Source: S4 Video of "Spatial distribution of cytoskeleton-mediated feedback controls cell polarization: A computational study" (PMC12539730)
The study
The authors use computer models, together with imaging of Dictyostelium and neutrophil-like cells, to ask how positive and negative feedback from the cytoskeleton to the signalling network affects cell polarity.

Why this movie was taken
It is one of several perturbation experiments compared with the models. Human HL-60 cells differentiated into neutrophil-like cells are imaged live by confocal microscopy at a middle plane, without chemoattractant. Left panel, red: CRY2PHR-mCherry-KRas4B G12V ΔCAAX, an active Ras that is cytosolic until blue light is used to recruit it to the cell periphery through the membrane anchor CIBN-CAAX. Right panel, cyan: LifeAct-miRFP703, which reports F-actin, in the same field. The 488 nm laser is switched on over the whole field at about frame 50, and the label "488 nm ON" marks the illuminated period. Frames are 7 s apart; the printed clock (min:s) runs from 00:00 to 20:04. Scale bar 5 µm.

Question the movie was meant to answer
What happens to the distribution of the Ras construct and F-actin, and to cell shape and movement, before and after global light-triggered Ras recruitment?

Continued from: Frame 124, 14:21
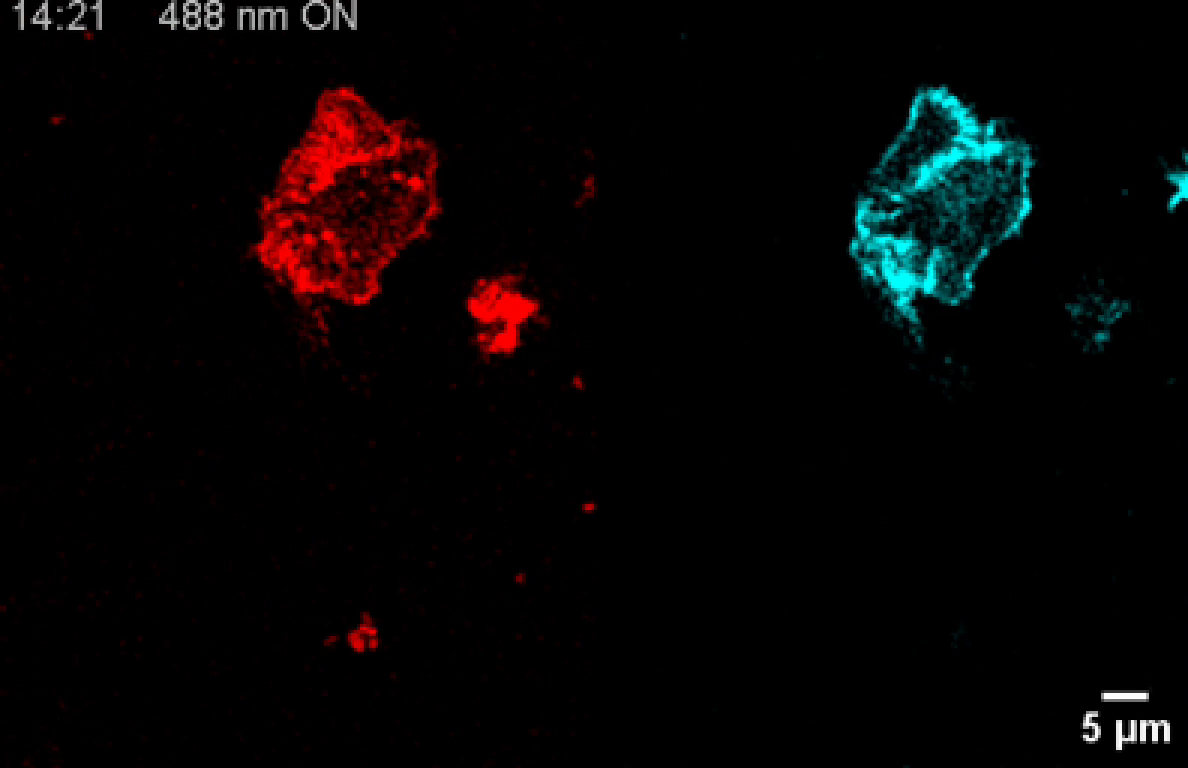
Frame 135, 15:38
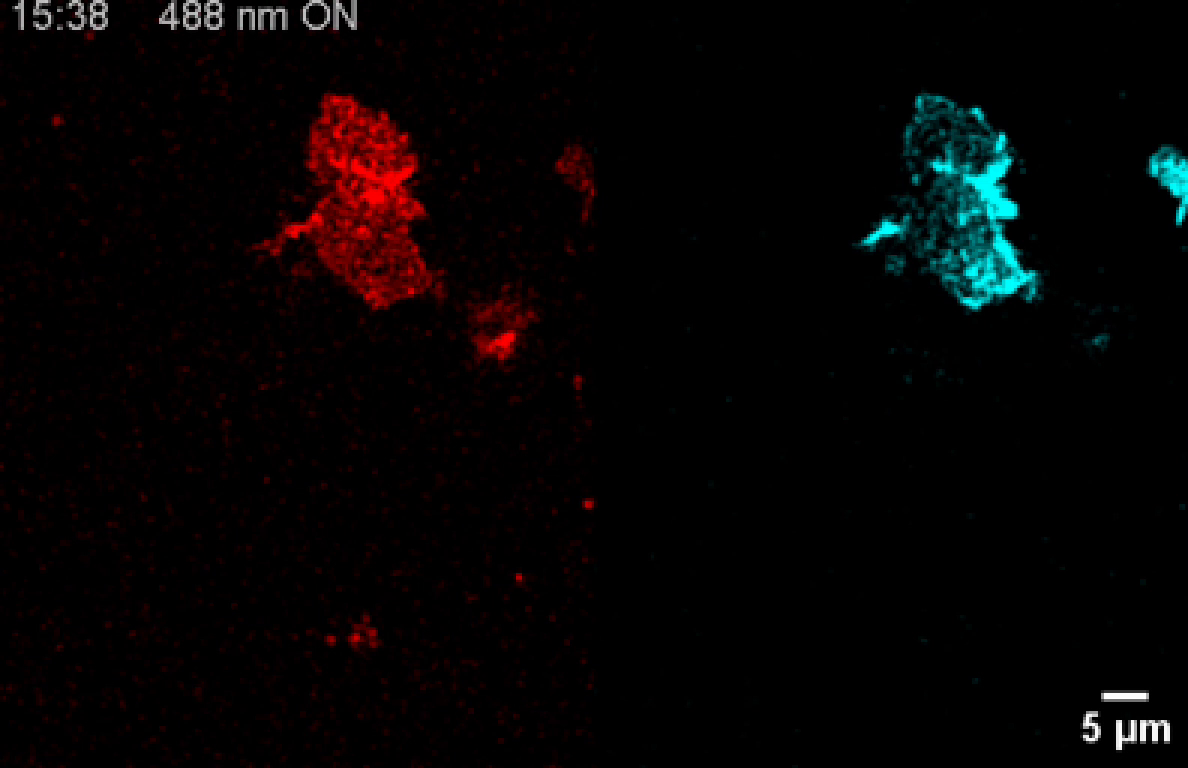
The two cells, still in contact, tidy their cortices and then polarise again, so more than nine minutes of recruited Ras has not locked in an all-round front. The ruffled, F-actin-rich side collapses from 14:21 to 14:49, leaving a smooth line around two distinct bodies. A Ras-bright band runs from the side spike around the Ras-dim body to the far lobe, so the originally lower cell has probably crawled past its neighbour, with the spike as its tail. That band narrows by 15:10, as expected if its rear is drawing in.

The Ras-dim body, probably the original upper cell, builds a dense F-actin front away from the contact between 14:49 and 15:10. This pushes a corner out about 4 µm while the adjoining flank pinches inward. Protrusion away from contact may again reflect local inhibition.

By 15:24 both markers fill the bodies and the Ras rims vanish. Immobile debris dims and the background rises in the same frame, so this is probably a focus shift, not Ras release or actin disassembly.

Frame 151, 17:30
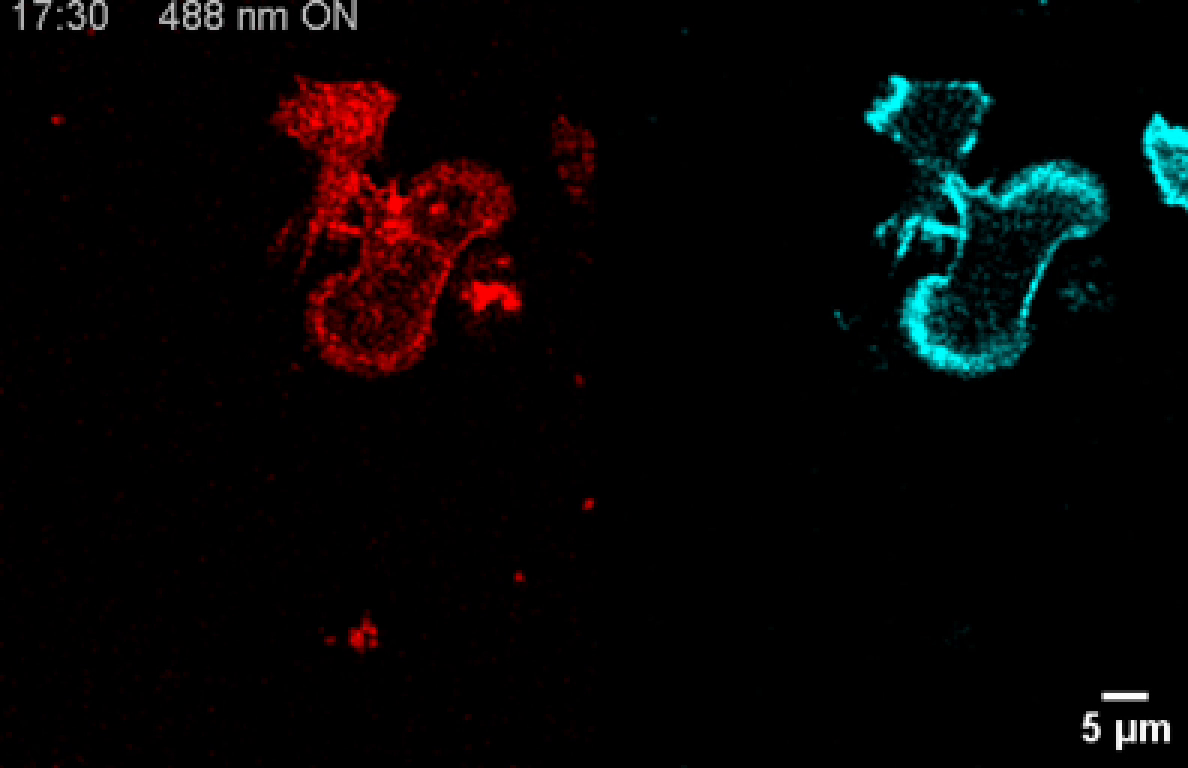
The Ras-dim cell now makes its most extensive front yet, about eleven minutes into illumination, then splits it in two. Its corner fans out by 16:13, and F-actin spreads along both sides; the unbroken dense edge reaches about 38 µm by 16:34, and at 16:55 a band covers nearly all of the free edge and the cell rounds up. The outer flank then thins within about 14 s to a smooth, inward-curving line, while two rounded fronts pull apart, stretching the cell to about 30 µm. Ras still rims this thin flank, so its loss of dense actin does not reflect loss of the construct. Recruited Ras probably promotes the spread, while local inhibition or tension between lobes breaks it up; similar splitting occurred before light, but at about 20 µm, and a front of about 42 µm formed in the other cell without recruitment.

The Ras-bright cell rebuilds F-actin on its outer face from about 16:20 and pulls away, leaving a Ras-filled neck and F-actin-rich fibres, which supports the side spike being its tail. Ras rims return by 15:59, as immobile debris and background also return to their earlier levels, consistent with a transient focus shift.

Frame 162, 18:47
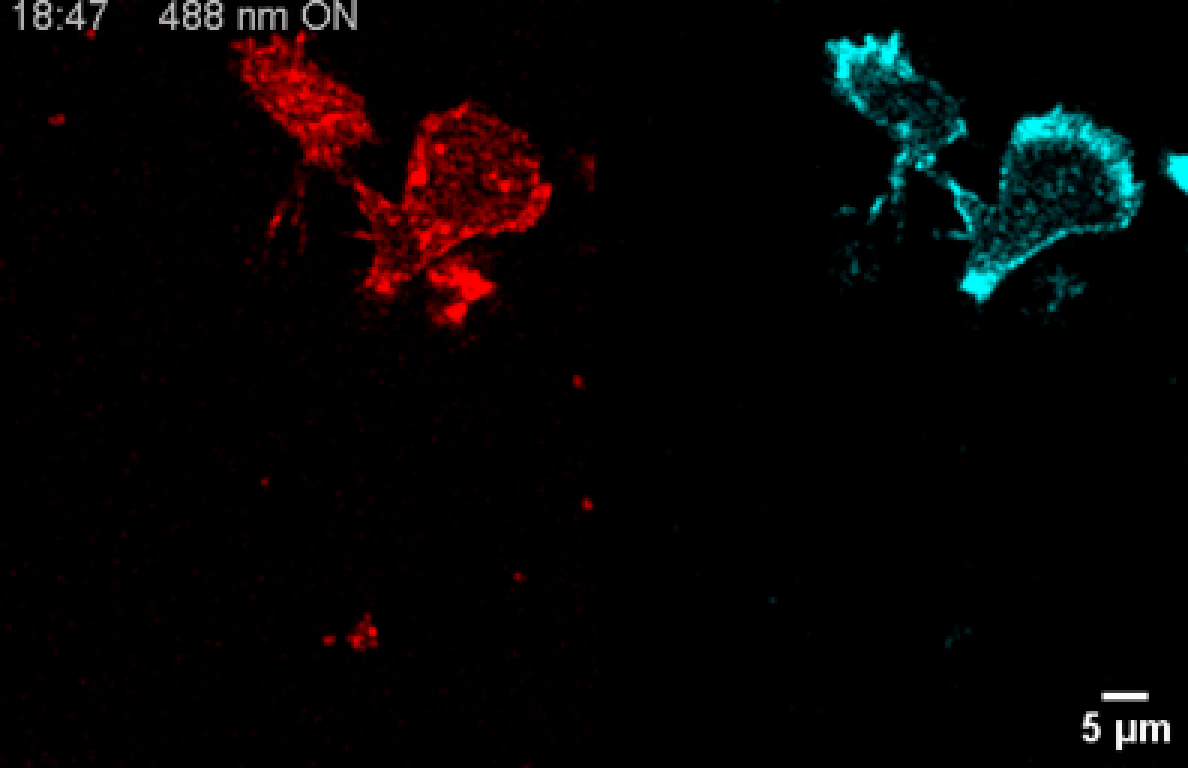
The Ras-dim cell now resolves its two fronts into one front and a tail, about thirteen minutes into illumination. Both lobes hold thick F-actin until 17:44. Within about 14 s the lower lobe's crescent shrinks to a narrow, angular edge, and it thins further by 18:12. The lobe then draws in roughly 10 µm and condenses into an F-actin-rich knot, probably actomyosin contracting against lingering adhesion. The surviving lobe advances about 5 µm and broadens into a fan.

Ras outlines the losing lobe as it collapses and remains in the tail, so recruited Ras does not prevent a front from becoming a rear. In HL-60 cells forced to split their front, the cell likewise stretches before committing late, and a fast-retracting edge usually ignores new stimulation until it is fully withdrawn [PMC10150694]. A similar refractory, contractile state could override Ras here, much as competition resolved before light.

The Ras-bright cell crawls away, its spiky F-actin front advancing about 8 µm and its body about half as far. Its neck thins to strands and its trailing fibres fade, so contact is now reduced to a fine tether and should confound polarity less.

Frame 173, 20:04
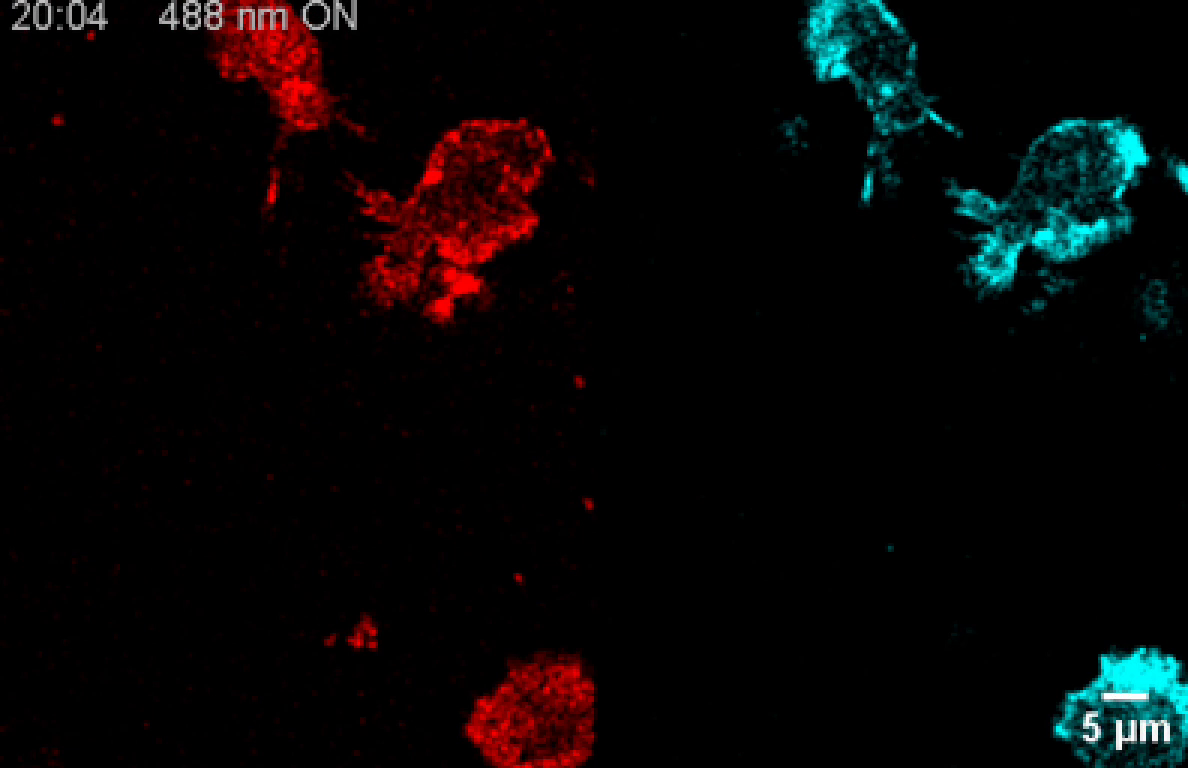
The Ras-dim cell loses its single front and then protrudes from several sites at once, including its former rear, about fourteen minutes into illumination. Its fan pushes out about 5 µm while narrowing to one corner by 19:22, then loses dense F-actin by 19:36 and draws back 4–5 µm. LifeAct rises through the body at the same time, as it did at 08:52 and 13:53. A spiky front appears on the adjoining face by 19:50. The tail knot splays into a fringed lobe, and within the last 14 s the smooth, Ras-outlined inner flank becomes a thick ruffle. Ras had marked that flank before dense actin rose there, so local inhibition has probably weakened, perhaps because losing the dominant front freed shared components or lowered tension. Recruited Ras could make this multi-site activation easier, but a Ras-bright piece of debris lies against this flank and tail, so touch could also have set off the ruffle.

The tether to the Ras-bright cell has broken, so contact with that cell is a less likely cause. It crawls away, shifting F-actin onto one side while its tail fibres shorten. A new cell crawls in behind a broad F-actin front although its Ras construct shows no thin rim, so recruitment is not needed for a wide front. Polarity is thus destabilised rather than permanently abolished.

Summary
Neutrophil-like cells move by keeping one part of the cortex protrusive, where Ras/PI3K and Rac typically drive branched actin, while RhoA and myosin II contract the rest. Here both cells broke symmetry without chemoattractant. Until 05:43 the Ras construct stayed cytosolic while fronts formed, split, competed and switched. The lower cell chose one front by 03:30 and crawled; the upper abandoned its front after 03:51 and rebuilt polarity on a new axis by 05:01.

Blue light came on at 05:43. In the upper cell the Ras interior halved within about 35 s at constant total signal, and a rim appeared from 05:57–06:04. Its front dissolved by 06:11, then rebuilt on one side from 06:25; dense F-actin did not follow Ras around the edge. The lower cell showed no convincing rim. The cells touched from about 08:17 until the tether broke after 18:47. The upper cell later made wide fronts: about 33 µm of edge at 11:33, a straight band at 12:36 and nearly its whole free edge at 16:55. Each broke up or narrowed. By 18:47 it had one front and a tail again, then protruded from several sites at 20:04.

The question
The movie answers this partly. Before light, the construct is cytosolic (00:00, 04:26), F-actin marks changing fronts and tails, and cells alternate between turning and crawling. After light, Ras outlines the upper cell, its edge up to twice as bright as its interior by 07:56, including edges with little F-actin. The shape then shifts among ovals, fans and multi-lobed forms, but polarity recurs and both cells still move. Broadening is modest: the upper cell's longest unbroken dense edge grows from about 31 µm (02:13) to about 38 µm (16:34), and only the band at 16:55 clearly goes further. The lower cell made a front of about 42 µm before light (04:47). Because it was lit throughout without a clear rim, it is an imperfect internal comparison: it also split, turned and crawled, but never approached an all-round front. With one clearly recruited cell, pre-light switching and contact during the broadest fronts, causation by Ras remains possible, not shown.

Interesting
First, Ras-marked membrane can stay actin-poor for minutes, then ruffle within 14 s (inner flank, 20:04, though debris touched it). Local inhibition or tension may gate Ras output: in neutrophils, membrane tension limits secondary fronts [PMC4900667], and fronts also carry local Rac inhibition [PMC10553818]. I am confident of the mismatch, not its cause; imaging PI3K, Rac and myosin reporters together, with acute ROCK inhibition, would test it.

Second, LifeAct rises several-fold through the recruited cell's body as one front is lost and before others form, three times (08:52, 13:53, 19:43), while Ras in the same region stays level; no comparable rise appeared before light. Fronts may compete for a shared actin pool, or the actin may be cortex above or below the plane. I am fairly confident of the rise and unsure of its source; volumetric imaging, then local front disassembly, would distinguish a released pool from released tension.

Third, protrusion often restarts away from cell contact (09:34, 15:10), suggesting contact inhibition. My confidence is low, since the lower cell kept actin at the contact until 09:13, it thickened again from 09:41, and membranes overlapped. Comparing isolated and colliding cells, with and without recruited Ras and with distinct membrane labels, would test it.

